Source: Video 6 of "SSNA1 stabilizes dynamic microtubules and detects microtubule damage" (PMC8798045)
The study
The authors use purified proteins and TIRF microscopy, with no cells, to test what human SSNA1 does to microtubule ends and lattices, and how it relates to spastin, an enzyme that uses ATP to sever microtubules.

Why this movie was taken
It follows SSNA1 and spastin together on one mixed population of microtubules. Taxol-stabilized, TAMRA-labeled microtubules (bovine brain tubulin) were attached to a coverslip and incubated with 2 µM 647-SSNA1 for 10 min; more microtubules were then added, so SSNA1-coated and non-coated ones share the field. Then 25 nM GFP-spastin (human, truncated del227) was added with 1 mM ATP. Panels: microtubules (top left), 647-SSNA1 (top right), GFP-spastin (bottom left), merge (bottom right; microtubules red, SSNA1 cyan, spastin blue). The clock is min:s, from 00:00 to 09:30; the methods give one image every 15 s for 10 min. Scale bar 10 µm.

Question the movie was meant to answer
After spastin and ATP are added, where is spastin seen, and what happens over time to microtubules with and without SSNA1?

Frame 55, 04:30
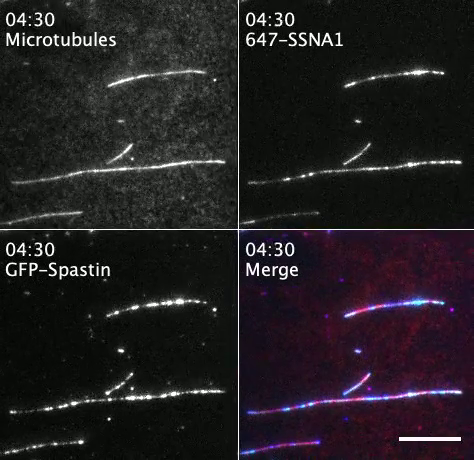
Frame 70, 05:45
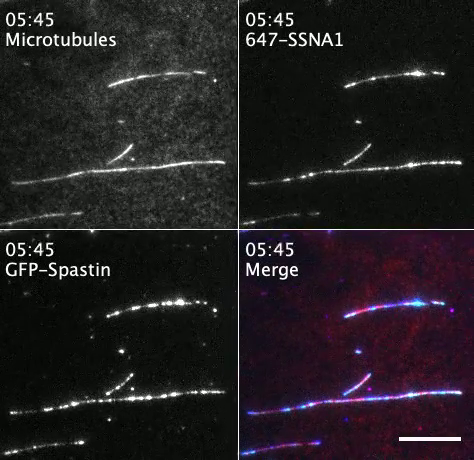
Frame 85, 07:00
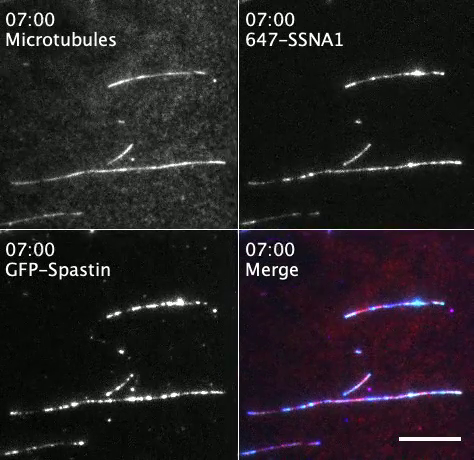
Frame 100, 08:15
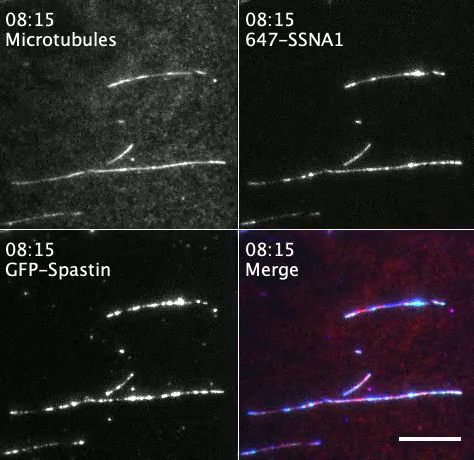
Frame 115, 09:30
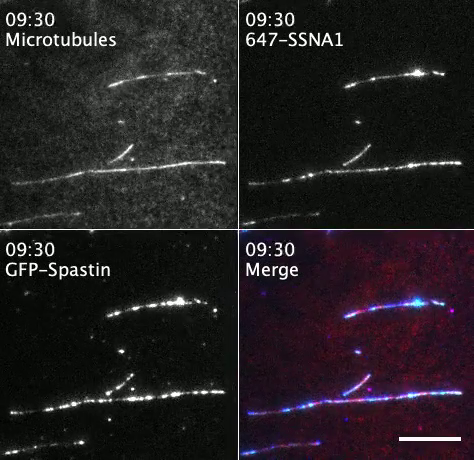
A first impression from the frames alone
SSNA1 and spastin persist on stretches that have lost most of their tubulin signal. By the end, tubulin in the middle of the curved filament is patchy and locally close to background, while SSNA1 and beaded spastin remain continuous there. The oblique filament's lower tip shows the same mismatch. On bare filaments spastin leaves with the tubulin. SSNA1 is known to self-assemble, so the coat may hold together as a sleeve over a few remaining protofilaments and keep spastin attached. That would be a partly dismantled microtubule that still looks whole in the SSNA1 channel. Bleaching of TAMRA is the main alternative.

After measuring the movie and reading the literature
Protective coat outlasts the microtubule wall beneath it
On four coated microtubules in one movie with the cutting enzyme spastin, the tubulin signal fell more than the signal of the SSNA1 coat, which hints that the wall thins beneath a coat still in place; where the wall opened fully most of the coat left too, and no control without enzyme activity was available.

The control that matters most, coated filaments with inactive spastin, is missing from the supplied movies. What follows shows a selective loss of tubulin signal, not its cause.

Spastin cuts microtubules by pulling tubulin out of the wall. The source paper says an SSNA1 coat lets spastin bind but blocks cutting. Are coated filaments intact, or thinned beneath a coat that looks whole?

On 4 of 4 coated filaments tubulin fell more than SSNA1, weakly on the oblique one: 0.48-0.80 of tubulin remains against 0.76-0.97 of SSNA1, while spastin rises 1.8-3.5 fold. On five bare filaments tubulin and most spastin disappear together. Of seven hand-picked stretches that ended at half their tubulin or less, SSNA1 kept a larger fraction in all seven, but stayed at 0.8 or above in only two; spastin ended higher in six and left with the tubulin in one. In the named middle of the curved filament SSNA1 also fell by about a third and tubulin stayed above background, so the first description was too strong. The oblique tip fits better: tubulin recedes about 2 pixels by 03:15 while SSNA1 and spastin hold.

Bleaching is an unlikely main cause, because tubulin dots hold their brightness and the loss is patchy, but another movie without spastin fades about 9% in 5 min, so it may add a share. Movement contributes too, since local tubulin and SSNA1 changes correlate. A bundled, uncoated microtubule remains possible.

The self-supporting sleeve is contradicted at both gaps that opened: at 05:45 SSNA1 was at 0.36 and 0.09, with tubulin at 0.34 and 0.20. Tubulin had fallen first at both (0.57 and 0.77), though they opened close together in time and a shared jolt cannot be excluded. In Video 5 the one coated filament that breaks also thins locally first, with SSNA1 falling too; all four measured there lose more tubulin than SSNA1, but free SSNA1 makes that weak support.

The paper holds much of this without discussing it. Figure 6G plots coated tubulin falling to about 0.7, Figure 6E has a stripe where tubulin darkens while SSNA1 stays, Figure 5 shows SSNA1 on dim, damaged lattice, and Figure 6 supplement 1 shows a gap in a coated filament. Spastin nanodamage short of cutting is known, as is katanin mass loss without severing. What is left as new is the order: thinning under a coat already in place. Inference: spastin slowly extracts tubulin beneath a coat that clings to the remaining wall. A no-ATP control and electron microscopy would decide it.

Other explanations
1. Bundles: an uncoated microtubule lying along a coated one is removed. For: initial tubulin varies about threefold along the curved filament; oblique-tip loss overlaps the clearing of bare filaments. Against: most coated loss is gradual and after 04:30, bare filaments nearly gone by 03:15; faint stretches end at 14-63, mostly below bare filaments at start (84-139), though illumination differs. 15%.
2. TAMRA bleaching. For: Figure 4 video 1 fades about 9% in 5 min with no spastin (clipped, more frequent frames, other label); all four Video 5 coated filaments fade. Against: patchy loss, flat dots; Video 5 fading is uneven, 14-55%. 8% as main cause; a minor share is likely.
3. Height, sideways or lengthwise movement. For: local tubulin and SSNA1 changes correlate (rho 0.66-0.85); broken pieces shift. Against: the selective part remains after dividing by SSNA1. 6%.
4. Slow loss of taxol microtubules without spastin. No movie here tests it; the katanin paper reports little loss without enzyme. 6%.
5. Fresh SSNA1 replacing lost coat. Not exclusive of the best explanation; Methods do not say whether free SSNA1 remained in this assay.

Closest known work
Nearest: PMC8798045 (opened; the source). Same proteins and same experiment; SSNA1 sits on dim, spastin-damaged lattice, and Figures 6E and 6G already show coated tubulin falling. Left as new: only the local comparison, tubulin falling more than SSNA1 under a coat that was there first, and thinning before a gap.
PMC13229199 (opened, passages): spastin extracts tubulin, leaving nanodamage that need not become a cut; says SSNA1 recognises damaged lattice. No loss beneath an SSNA1 coat in the passages read.
PMC6618852 (opened, passages): katanin removes polymer from taxol microtubules without visible severing, from ends when tails are cut. Different enzyme, no coat.
PMC12350680 (opened, passages): C. elegans SSNA-1 fibrils; no spastin experiment in the passages read.
Basnet 2018 (PMC6330057): seen only as cited.

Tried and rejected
Uniform bleaching as main cause: disfavoured by flat dots and patchy loss, not excluded as a share. GFP bleed-through: rejected. Channel drift: tubulin and SSNA1 agree within about 0.3 px. Sleeve across open gaps: contradicted at 2 of 2. Dense SSNA1 protects locally: 2 of 4 filaments only. First Video 5 linescans were misplaced, redone in a check. First close-up of the curved filament missed it, redone in a check. An early joint rise of tubulin and SSNA1 at long px 118-126 was left aside; settling towards the glass would explain it. My first draft quoted only the least-faded Video 5 filament; all four are now given.

